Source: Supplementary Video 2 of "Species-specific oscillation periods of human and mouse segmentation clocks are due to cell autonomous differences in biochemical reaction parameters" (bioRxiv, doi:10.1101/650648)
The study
The authors turn mouse embryonic stem cells and human induced pluripotent stem cells into presomitic mesoderm (PSM)-like cells in culture, and compare the segmentation clock, the gene activity that times body segment formation, between the two species.

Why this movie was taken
To look at PSM cells without neighbours. Cells were re-seeded sparsely so that they do not touch, in medium with luciferin and latrunculin A. They carry a HES7 promoter-luciferase reporter; its light reports HES7 promoter activity. Left column: one mouse cell; right column: one human cell. The top row appears to be luciferase light in false colour (purple/blue dim, yellow/red bright, judged from the frames), and the bottom row the phase image of the same cells. The printed clock runs from 00:00 to 23:40, read as hours:minutes; about 72 distinct frames suggest one every 20 min. No scale bar is visible in the frames shown.

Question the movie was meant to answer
How does the HES7 reporter signal behave over time in a single isolated PSM cell, and how do the mouse and human cells compare?

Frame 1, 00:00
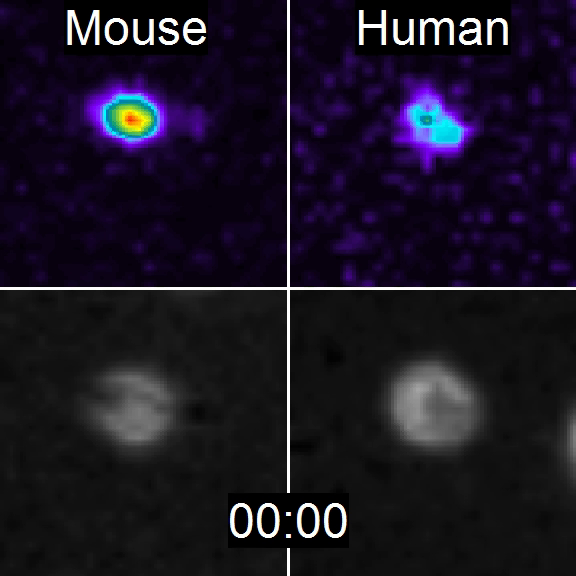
Each of these two PSM-like cells carries a molecular oscillator that, in the embryo, paces segment formation. From other work, HES7 protein represses its own promoter; because transcription, splicing, translation and export take time, the repressor arrives late, shuts the gene off, and is then degraded along with its mRNA, so the promoter fires again. In tissue, Delta-Notch signalling keeps neighbouring cells in step, with cycles of about 2 to 3 hours in mouse and 5 to 6 in human. Isolation removes contact-dependent Notch input, so the test is whether one cell can cycle alone and at its species' pace. Latrunculin A blocks actin polymerisation; in mouse PSM cells this lowers YAP activity, which otherwise tends to silence isolated cells.

Both cells are rounded and free of contacts, as expected without adhesion or much F-actin; the human cell's nearest neighbour lies well apart. Both already emit luciferase light, so the HES7 promoter has been active recently in each. The mouse cell is strongly lit, the human cell weaker and patchier, probably because few photons are collected. One time point cannot reveal whether either signal is rising or falling, and brightness between species may reflect reporter or display differences rather than promoter strength.

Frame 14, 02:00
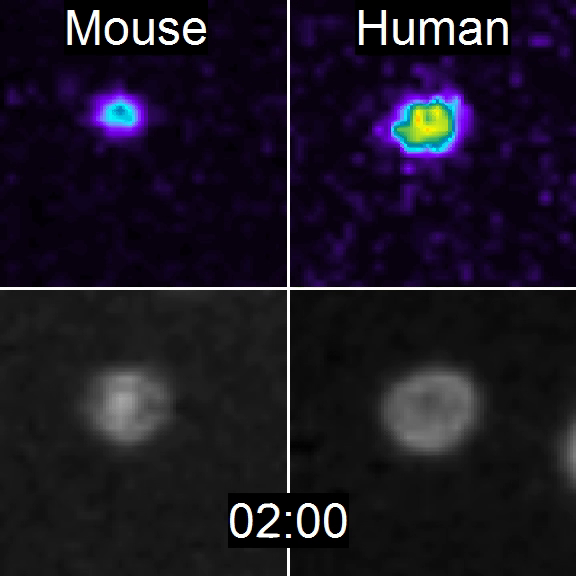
The two isolated cells are now moving in opposite directions through HES7 expression. In the mouse cell the promoter has probably been shut off: reporter light stays near its opening level for roughly the first half hour, then falls at every step to a small dim spot at 02:00. Such a fall requires luciferase and its mRNA to turn over quickly, so little is being made to replace what decays. HES7 protein made during the earlier active phase is the likely repressor.

The human cell stays low for about the first hour, flickering at photon-noise level, then brightens at each step from about 01:20 and is still climbing at 02:00. Its promoter has probably been released from repression; because luciferase must first be transcribed and translated, firing began somewhat before the light rose.

Both cells remain round, intact and without contacts, so the human rise needs no touching neighbour. The mouse decline alone could still be silencing or failing metabolism; only a renewed rise would show cycling.

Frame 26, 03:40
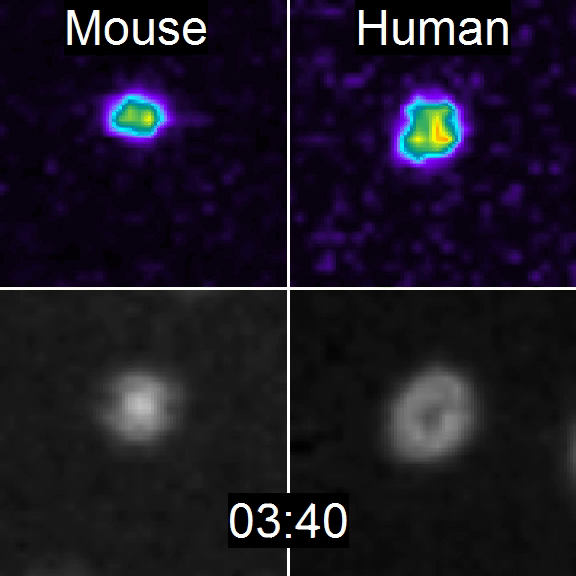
The mouse cell has restarted its HES7 promoter without any neighbour, which answers the doubt left at 02:00: the earlier fall was neither lasting silencing nor metabolic failure. Its reporter light bottoms out near 02:20, climbs to a crest at 03:20, below its opening level, and is a little dimmer by 03:40. Probably the HES7 protein made earlier has been degraded far enough to free the promoter; because luciferase lags transcription, release likely came before the visible rise. The turn at 03:20 suggests new HES7 is already accumulating, but one dip and recovery cannot yet give a period or exclude irregular bursting.

The human cell reaches its high phase by about 02:20 and then stays near it, with a slightly smaller lit area by the end. Production and decay of luciferase are probably close to balanced, with repression perhaps beginning. The cell also becomes more oval, so its smaller lit area may partly reflect shape. Its bright patches shift at each step, as expected from photon noise rather than local expression.

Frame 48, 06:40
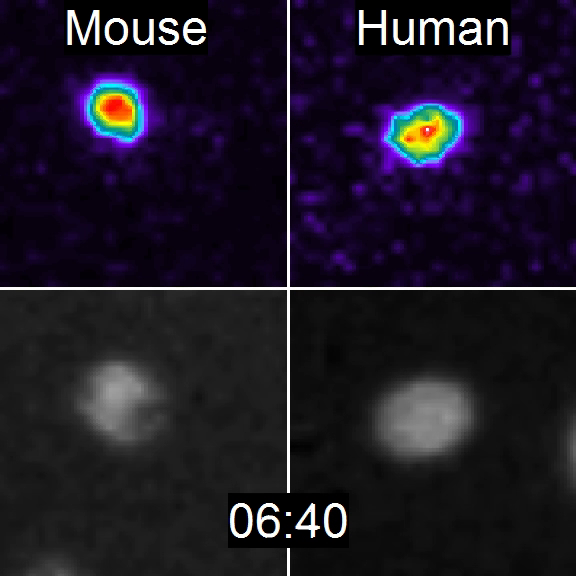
Both isolated cells have now passed a second low and restarted the HES7 promoter, which favours a cell-autonomous oscillator over a single pulse. The mouse reporter falls from 03:40 to a low near 05:00, is bright again by 05:40, peaks near 06:00 and is clearly lower by 06:40. Its lows, near 02:20 and 05:00, are about 2 h 40 min apart. The human cell fades more slowly, in its first complete shutdown on view, reaches its low near 05:40, then rises strongly by 06:40. Its previous low was within the first hour, giving a first estimate of roughly 5 h.

The human slowdown probably reflects slower HES7 production, turnover or feedback delays within the cell; this reporter cannot say which. The mouse's latest peak far exceeds the one near 03:20 despite similar spacing, so amplitude varies more than timing so far, perhaps through noisy expression in one cell. With so few cycles, regularity remains unproven, and both cells being bright at 06:40 is coincidental overlap rather than synchrony.

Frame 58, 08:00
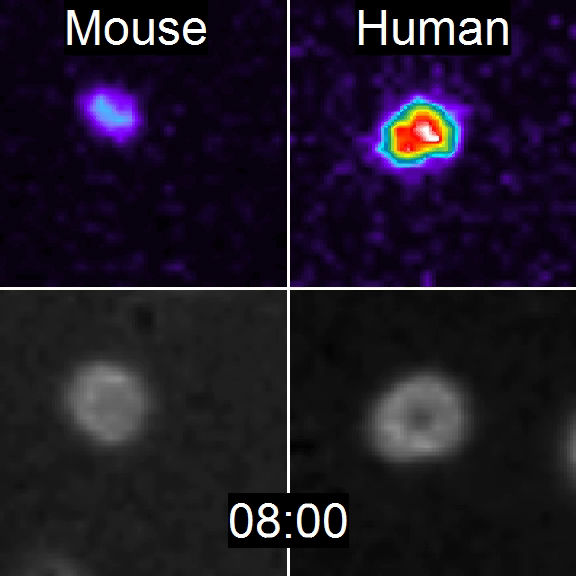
The two clocks have separated again: the mouse cell is in its third shutdown while the human cell is near the top of its cycle. The mouse reporter dims at every step from 06:40 to a faint patch at 08:00, so luciferase is decaying faster than it is replaced, probably because HES7 from the strong pulse near 06:00 now represses the promoter. No upturn is visible by 08:00, at least 3 h after the 05:00 low, so this cycle is longer than the last. That qualifies my earlier view that timing varies less than amplitude; a large pulse may simply leave more repressor and luciferase to clear.

The human reporter climbs until about 07:40, then holds or dips slightly, within noise and display saturation. Its two-hour rise from 05:40 outlasts the mouse's roughly one-hour rise, so the human cell is slower in accumulation as well as decline. The human cell's dark centre at 08:00 may be a vacuole or focus shift; its strong light argues against failing metabolism.

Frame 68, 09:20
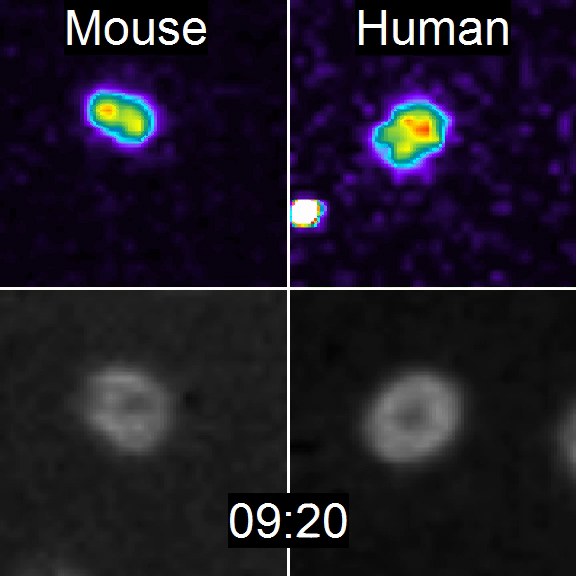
The mouse cell has fired its HES7 promoter again, so its long third shutdown was repression being cleared, not silencing. Reporter light bottoms at 08:20, rises slightly by 08:39, then jumps by 09:00 and is still higher at 09:20. The lows near 02:20, 05:00 and 08:20 give cycles of about 2 h 40 min and 3 h 20 min, near the mouse pace but variable, plausibly because a lone cell has no neighbours to correct its timing.

The human cell is moving the other way: its light stays high until about 08:20, then dims modestly at each step to 09:20. Repression has probably begun, and the slow fall fits its longer cycle.

From 08:20 the mouse cell is longer and its light forms two lobes along that length, inside one outline. This group's HES7 reporter luciferase carries a nuclear localisation signal (PMC10321541); if that construct is used here, the lobes fit a folded nucleus or two nuclei better than cytoplasm beside a vacuole. No cell division is visible. The single-frame flash away from the human cell has no cell beneath it and is probably a detector hit.

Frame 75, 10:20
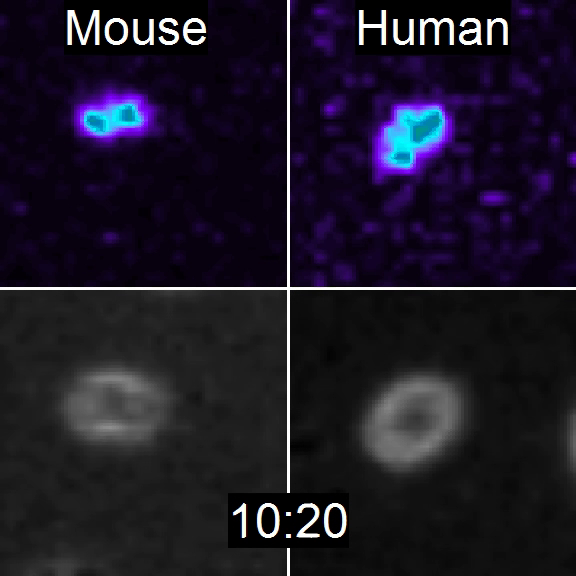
Both cells are now in the shutdown phase of the HES7 cycle, having entered it at different times. The mouse reporter peaks near 09:20 and falls at every step to 10:20, so its promoter was probably repressed again within about an hour of the visible rise. Its peaks near 03:20, 06:00 and 09:20 lie about 2 h 40 min and 3 h 20 min apart, matching the uneven spacing of its lows.

The human decline, gentle before 09:20, now steepens until little bright signal remains, confirming that its high phase has ended. Its high phases, centred near 03:00 and 08:00, lie about 5 h apart.

This hour's human fall looks about as steep as the mouse's, qualifying my earlier contrast in decline: the human cell's longer time in the high phase may matter more. Reporter decay also reflects luciferase turnover, not HES7 turnover directly. The shared fall is overlap between unequal periods, not coupling.

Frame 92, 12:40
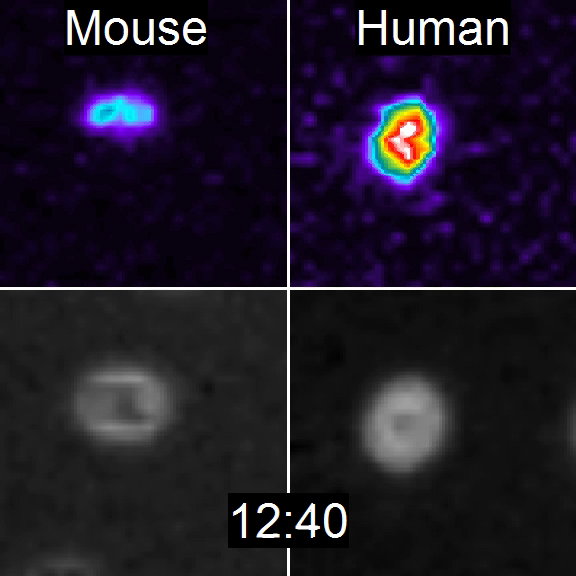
Both isolated cells have restarted the HES7 promoter from separate lows, and they are out of phase again. The mouse reporter bottoms at 10:40, climbs to a plateau around 11:40 to 12:00, and is well into its next fall by 12:40, as expected if newly made HES7 has shut the promoter again. Its last low-to-low interval is about 2 h 20 min, after 2 h 40 min and 3 h 20 min, so the long cycle did not begin a steady slowdown or run-down.

The human cell reaches its low near 11:20, begins to recover by 11:40, then brightens steeply to 12:40. Lows at 05:40 and 11:20 give a cycle of about 5 h 40 min, firmer support for a roughly twofold slower clock without neighbours.

The human cell rounds up as it brightens, which may concentrate its light but probably cannot explain so large a rise. A bright body appears briefly in the mouse cell's phase image, but its reporter stays high after that body disappears.

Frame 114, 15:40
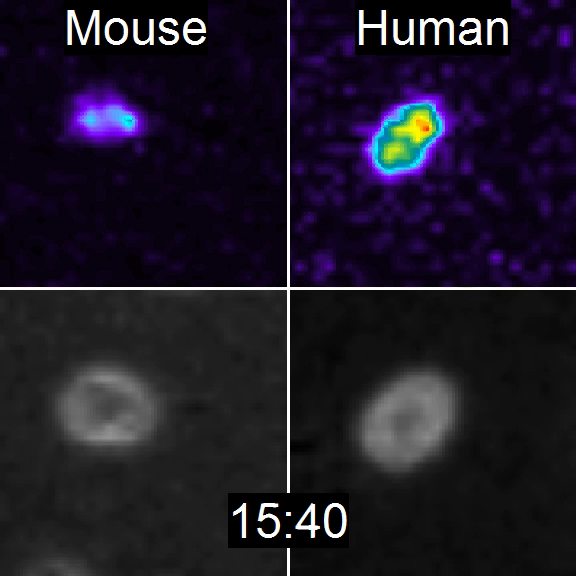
The mouse cell has run through another repression and release of its HES7 promoter while the human cell has passed a single crest. The mouse reporter keeps falling to a flat low at 13:20 to 13:40, rises by 14:00, peaks near 14:40 and is low again by 15:40. Its latest low-to-low interval is about 2 h 40 min to 3 h, within the earlier 2 h 20 min to 3 h 20 min spread, so an isolated cell restarts repeatedly with imprecise timing.

The human reporter crests around 13:00 to 14:00, then declines through 15:40 but stays well above its last low. Accumulated HES7 is probably now repressing the promoter. Crests near 07:40 to 08:20 and 13:00 to 14:00 again give about 5 to 6 h, though display saturation blurs their exact tops.

The human cell is already oval while at its brightest, which weakens the idea that rounding up concentrated its light.

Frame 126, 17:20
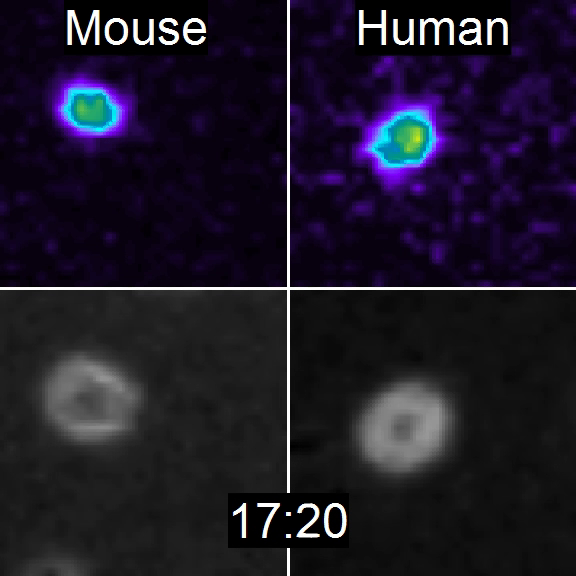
The mouse cell has released its HES7 promoter from repression once more, while the human cell has slipped into an unusually shallow trough. The mouse reporter keeps fading to a low at 16:00 to 16:20, then brightens at every step to 17:20. Low to low this cycle takes about 2 h 40 min, in the middle of this cell's range. HES7 from the crest near 14:40 has probably been degraded far enough for the promoter to fire.

The human decline slows after a clear drop by 16:00 and flattens near 16:40 to 17:00, still far above the 11:20 low. Repression may be weaker this time, or leftover luciferase may be larger; the light cannot separate these. If this is the trough, the cycle is about 5 h 20 min to 5 h 40 min, as before. The brighter core at 17:20 is only one small step, and the cell is also rounder then, so an upturn is not yet established.

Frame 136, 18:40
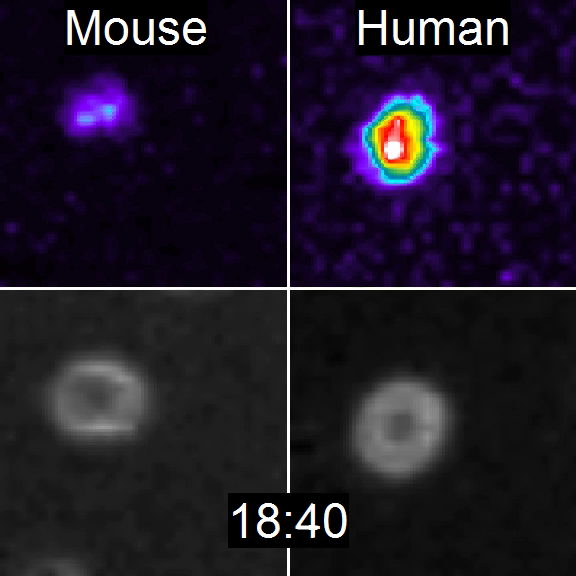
The two isolated cells now move in opposite directions: the human cell has released its HES7 promoter, while the mouse cell has shut its own off again. Human reporter light climbs at every step, gently to 17:40 and then steeply, to its strongest at 18:40. That confirms the upturn I left open and places the trough near 16:40 to 17:00, 5 h 20 min to 5 h 40 min after the 11:20 low. Its outline changes too little to explain the gain. This strong recovery makes the shallow trough a true low of the cycle rather than the start of damping, probably with incomplete repression or leftover luciferase.

Mouse light crests near 17:20, about 2 h 40 min after the previous crest, then fades to a faint patch by 18:40. This crest is modest compared with the one near 06:00, so even a small pulse is followed by shutdown, probably because enough HES7 was made to repress the promoter. No mouse upturn is visible yet.

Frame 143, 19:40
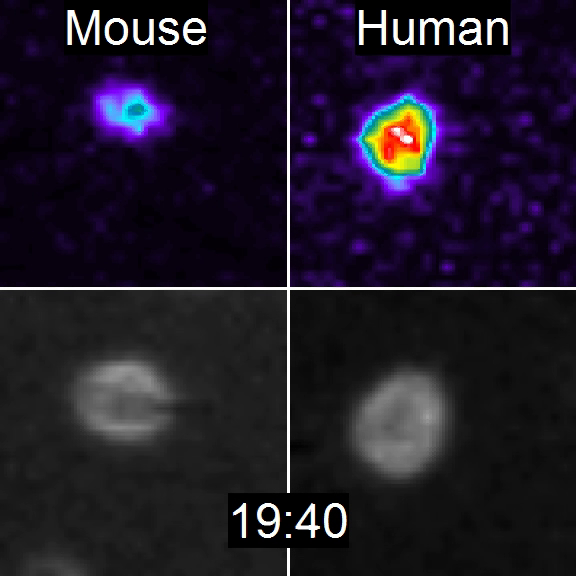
The mouse cell has released its HES7 promoter again while the human cell holds at the top of its cycle. Mouse light reaches a low near 19:00, recovers slightly by 19:20 and is clearly brighter at 19:40, though still modest. Repressor from the small crest near 17:20 has probably been cleared. This low comes about 2 h 40 min to 3 h after the last one, within the mouse cell's earlier spread, so a weak pulse did not bring a distinctly shorter cycle.

The human rise has stopped: its light stays about level from 18:40 to 19:40, with the bright core shifting only as photon noise would. Luciferase production and decay are probably near balance, perhaps as new HES7 begins to repress the promoter, but no decline is established. This high phase begins roughly 5 to 6 h after the 13:00 to 13:40 crest. The human cell becomes more angular without a matching change in light, further evidence that shape contributes little to the reporter's swings.

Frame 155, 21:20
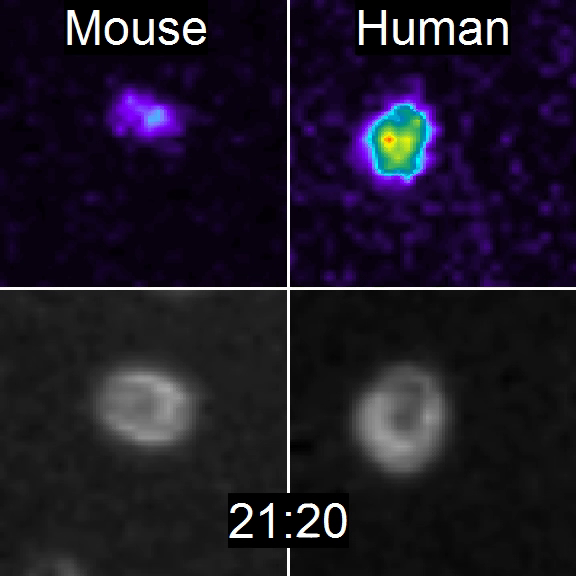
Both isolated cells are again in the shutdown phase of the HES7 cycle, as around 10:20, each at its own pace. The mouse reporter crests near 20:20, then dims at every step to a small weak patch at 21:20, probably because newly made HES7 has repressed the promoter. This crest comes about 3 h after the one near 17:20, within the cell's earlier spread, and is again well below the 06:00 crest. The mouse cell is roundest at 20:20, which may sharpen the peak, but it stays round at 20:40 while its light is already falling.

The human reporter holds near its plateau until about 20:20, then falls at each step through 21:20, when it is still well above its lows. Repression has therefore probably taken hold after a high phase of roughly 1 h 40 min. That phase is centred near 19:30, about 5 h 40 min to 6 h after the previous crest, so this human cycle sits at the long end of my estimate. Neither cell has yet reached a confirmed low.

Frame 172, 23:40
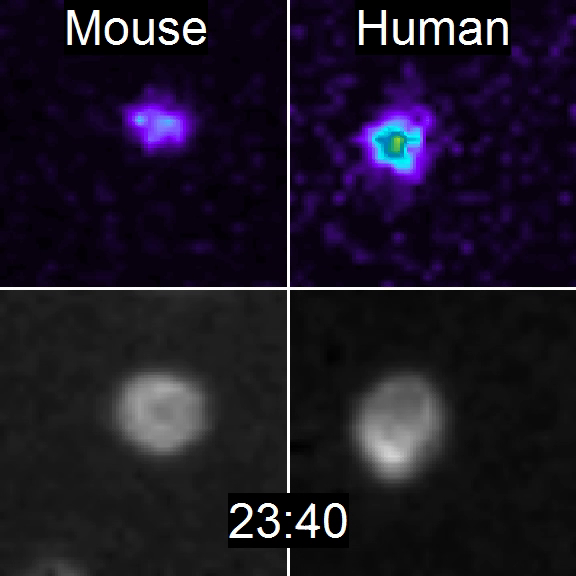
Both isolated cells have been through another low of the HES7 cycle, so each is still oscillating after nearly a day without neighbours. The mouse promoter is released first: reporter light bottoms at 21:40, about 2 h 40 min after the last low, rises to a weak crest around 22:20 to 23:00, and has faded most of the way back by 23:40. Recent mouse crests are small, perhaps from waning expression or cell health, yet their timing holds.

The human reporter fades at each step to a low at 23:00 to 23:20, as expected if HES7 still represses the promoter, and has a brighter core at 23:40. Release is likely but rests on one frame, and the cell's changed phase appearance may contribute. If real, this cycle lasts about 6 h to 6 h 40 min, the longest in this cell.

Low to low, the mouse averages about 2 h 45 min over seven cycles, and the human about 5 h 50 min over the last three. In this pair, species tempo therefore persists without contact; one cell each cannot show how general that is.

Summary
Each cell contains a delayed negative feedback loop. From other work, the HES7 promoter drives production of its own repressor, which shuts the gene off and is then degraded, freeing the promoter to fire again. The luciferase light follows promoter activity with a lag and does not show HES7 protein itself. Without touching neighbours, both cells kept cycling for nearly 24 h.

The mouse reporter fell from its bright start to lows near 02:20, 05:00, 08:20, 10:40, 13:20 to 13:40, 16:00 to 16:20, 19:00 and 21:40, recovering after each. Its crest near 06:00 was the strongest, and the later ones were much weaker.

The human reporter was low in the first hour, then reached high phases around 02:20 to 03:20, 07:40 to 08:20, 13:00 to 14:00 and 18:40 to 20:20. Its later lows fell near 05:40, 11:20, 16:40 to 17:00 and probably 23:00 to 23:20. The two cells drifted in and out of phase because their periods differ.

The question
For this pair the movie answers clearly: the HES7 reporter oscillates in each isolated cell, about twice as fast in the mouse cell. Mouse lows from 02:20 to 21:40 span seven cycles averaging about 2 h 45 min, ranging from 2 h 20 min to 3 h 20 min at 20 min sampling. Human lows from 05:40 to about 23:10 span three cycles averaging about 5 h 50 min, although the last low rests on one brighter frame at 23:40. In the paper's companion movie of dense cultures the light crests about every 2 h 45 min in mouse and every 6 h 10 min in human, so losing contact changed the tempo little here. Contact is therefore not needed for cycling or for the tempo difference. For the species comparison the answer is partial: there is one cell each, possibly chosen for display, and secreted signals in the medium are not excluded.

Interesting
First, the mouse crests weaken while their timing roughly holds, whereas the human crests grow and then hold. Dense mouse cultures in the companion movie also dim over the day, so isolation is probably not the cause. Pulse size and period may be set separately, or falling luciferin, cell health or PSM identity may dim the mouse reporter. I am confident of the weakening, not the cause. Many cells carrying a constitutive second luciferase would separate these.

Second, the human trough near 16:40 to 17:00 stays well above the 11:20 low, yet the next rise comes on time. Repression may not need to be complete to reset the clock, or leftover luciferase may hide a full shutdown. I am confident of the shallow trough, not of its cause. Live imaging of HES7 transcription and protein would tell.

Third, neither cell visibly divides, but from 08:20, after the joint-longest gap between lows, the mouse light often forms two lobes within one outline. This group's HES7 luciferase carries a nuclear localisation signal (PMC10321541), so two lobes may mean two nuclei. Latrunculin can block cytokinesis, and a mitosis without division could pause transcription, stretch that cycle and alter gene dosage; a folded nucleus is equally plausible. This is a guess, testable with a nuclear marker and a DNA replication reporter.

